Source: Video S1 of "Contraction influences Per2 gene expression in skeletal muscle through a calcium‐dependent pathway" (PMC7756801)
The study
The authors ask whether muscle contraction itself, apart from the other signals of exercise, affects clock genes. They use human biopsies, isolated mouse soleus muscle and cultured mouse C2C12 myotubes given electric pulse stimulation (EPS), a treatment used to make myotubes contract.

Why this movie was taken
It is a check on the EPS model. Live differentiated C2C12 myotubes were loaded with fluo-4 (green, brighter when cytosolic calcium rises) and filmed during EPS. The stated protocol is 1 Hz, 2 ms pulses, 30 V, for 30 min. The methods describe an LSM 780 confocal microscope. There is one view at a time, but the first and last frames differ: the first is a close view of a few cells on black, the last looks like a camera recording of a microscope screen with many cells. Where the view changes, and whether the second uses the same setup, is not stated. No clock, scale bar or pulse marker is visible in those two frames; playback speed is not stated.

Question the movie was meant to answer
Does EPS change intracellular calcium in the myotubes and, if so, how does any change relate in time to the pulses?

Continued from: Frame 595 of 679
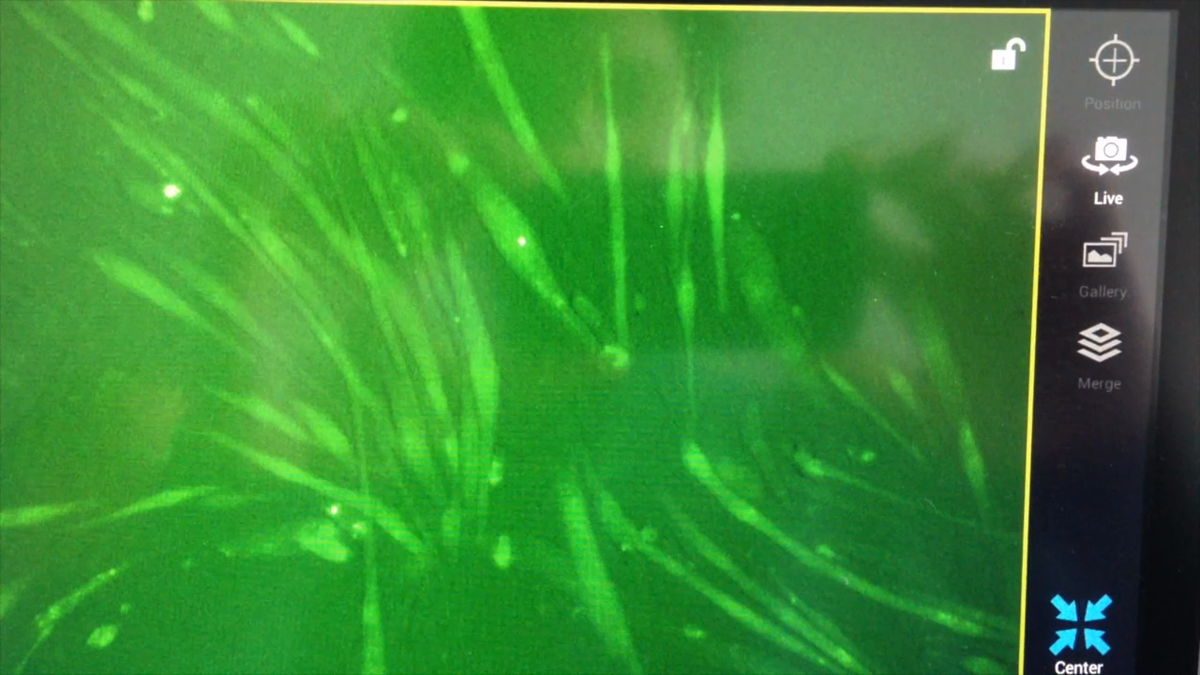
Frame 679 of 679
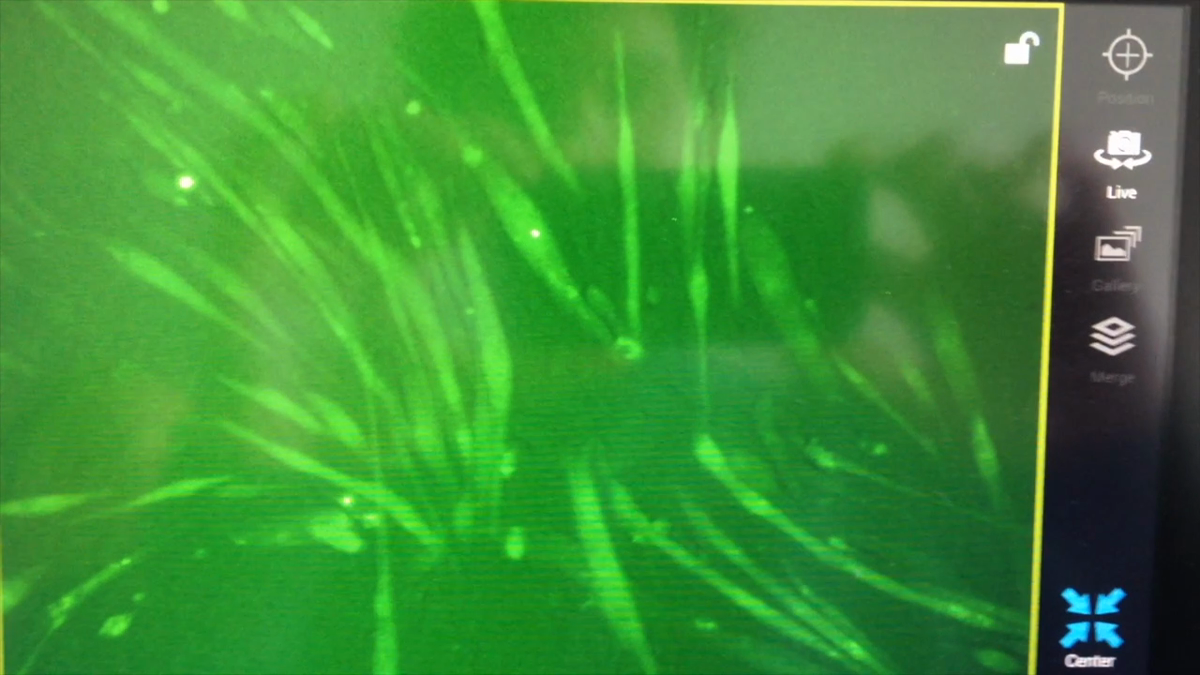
The same myotubes flash three more times, keeping a spacing of about 30 frames, and the movie ends near the peak of the third. That makes six shared rises in this view, with the same cells responding each time and the same cells and compact spots staying out. The spaces between cells again stay constant, so this is calcium and not exposure. Six synchronous, evenly spaced rises across the culture are hard to explain by spontaneous firing and point to the EPS pulses as the common trigger.

Fluo-4 falls back after each rise, no cell rounds up or detaches, and no sustained loading builds. The filmed display moves too much to measure small twitches, so contraction can be neither shown nor excluded here.

Together the three views show muscle cells releasing and clearing calcium on a fixed beat, as expected if each pulse excites the membrane, the sarcoplasmic reticulum releases calcium and SERCA takes it back. The movie does not show which channel opens, and without a pulse marker or an unstimulated period it cannot prove that every rise follows one pulse.

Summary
In skeletal muscle, depolarisation acts through Cav1.1 to open RyR1, sarcoplasmic reticulum calcium permits contraction, and SERCA pumps it back. Fluo-4 reports only the calcium. No clock is visible, so times are frame numbers.

In frames 1–255 the central cell, a thin myotube or unfused myocyte, fired about fifteen evenly spaced calcium transients, 17 to 18 frames apart. The upper neighbour and, weakly, the broad lower cell kept the same beat, while a speckled body stayed flat. Calcium rose in the cytoplasm first and in the nuclear region just after.

From 257 to 507 two broad, probably fused myotubes fired about fourteen transients together at the same spacing. Bright and dim regions cutting across both cells were releases caught mid-scan, not waves. A round cell and the puncta's brightness held steady.

From 509 to 679 about twenty cells of a wider culture, filmed from a screen, flashed together six times, about 30 frames apart, while the spaces between them did not change. No view showed sustained calcium loading. One myotube may have twitched by about 0.2% of its length; larger shortening was not seen.

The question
Calcium in the cells does change: each transient rises steeply, decays, and returns to a stable low level. Rises of about 1.8 to 4 times the low level in the well-responding cells of the close views, beside steady structures, exclude a field-wide artefact.

The timing is answered in part. The transients keep a fixed beat, and separate cells rise together once scan timing is allowed for, which strongly favours pacing by EPS over spontaneous cycling. In the wide view the spacing would be one second, the stated pulse rate, if that segment plays at 30 frames per second. The close views have a shorter spacing in frames, so they would have to be played faster for the same 1 Hz. Playback speed is unstated, and there is no pulse marker or unstimulated period, so one transient per pulse and the delay after each pulse are not proven. Other C2C12 cultures show calcium rises in step with 1 Hz pulses (PMC3534077).

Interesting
1. The nuclear region of the first cell filled after the surrounding cytoplasm and cleared about one and a half to three times more slowly, depending on the cytoplasm compared. At 1 Hz the nucleus would spend much of each cycle with raised calcium, which could influence transcription and so clock genes. Confidence is high for the lag, moderate for the ratio because the nuclear peak saturates the display, and low for any function. Test: nuclear- and cytosol-targeted calcium sensors with fast line scans, then clock-gene measurement with nuclear calcium buffered.

2. Cells differed in response to one trigger. The broad lower cell rose only by about a fifth to a quarter (1–255), one cell beside the myotubes showed a slow rise off the beat (about 340–400), and some wide-view cells did not flash. They may lack mature Cav1.1–RyR1 coupling or be poorly loaded. Confidence is high for the difference and low for the cause. Test: apply caffeine, then ionomycin as a loading check, and stain the same cells for Cav1.1, RyR1 and myosin.

3. Calcium cycled strongly with little or no shortening (257–507). Sarcomeres may be immature, so EPS effects could come from calcium more than from force. Confidence is moderate for the tiny twitch and high that large contractions are absent in the close views. Test: fast brightfield or traction-force imaging, then clock-gene measurement with a myosin inhibitor that leaves calcium release intact.

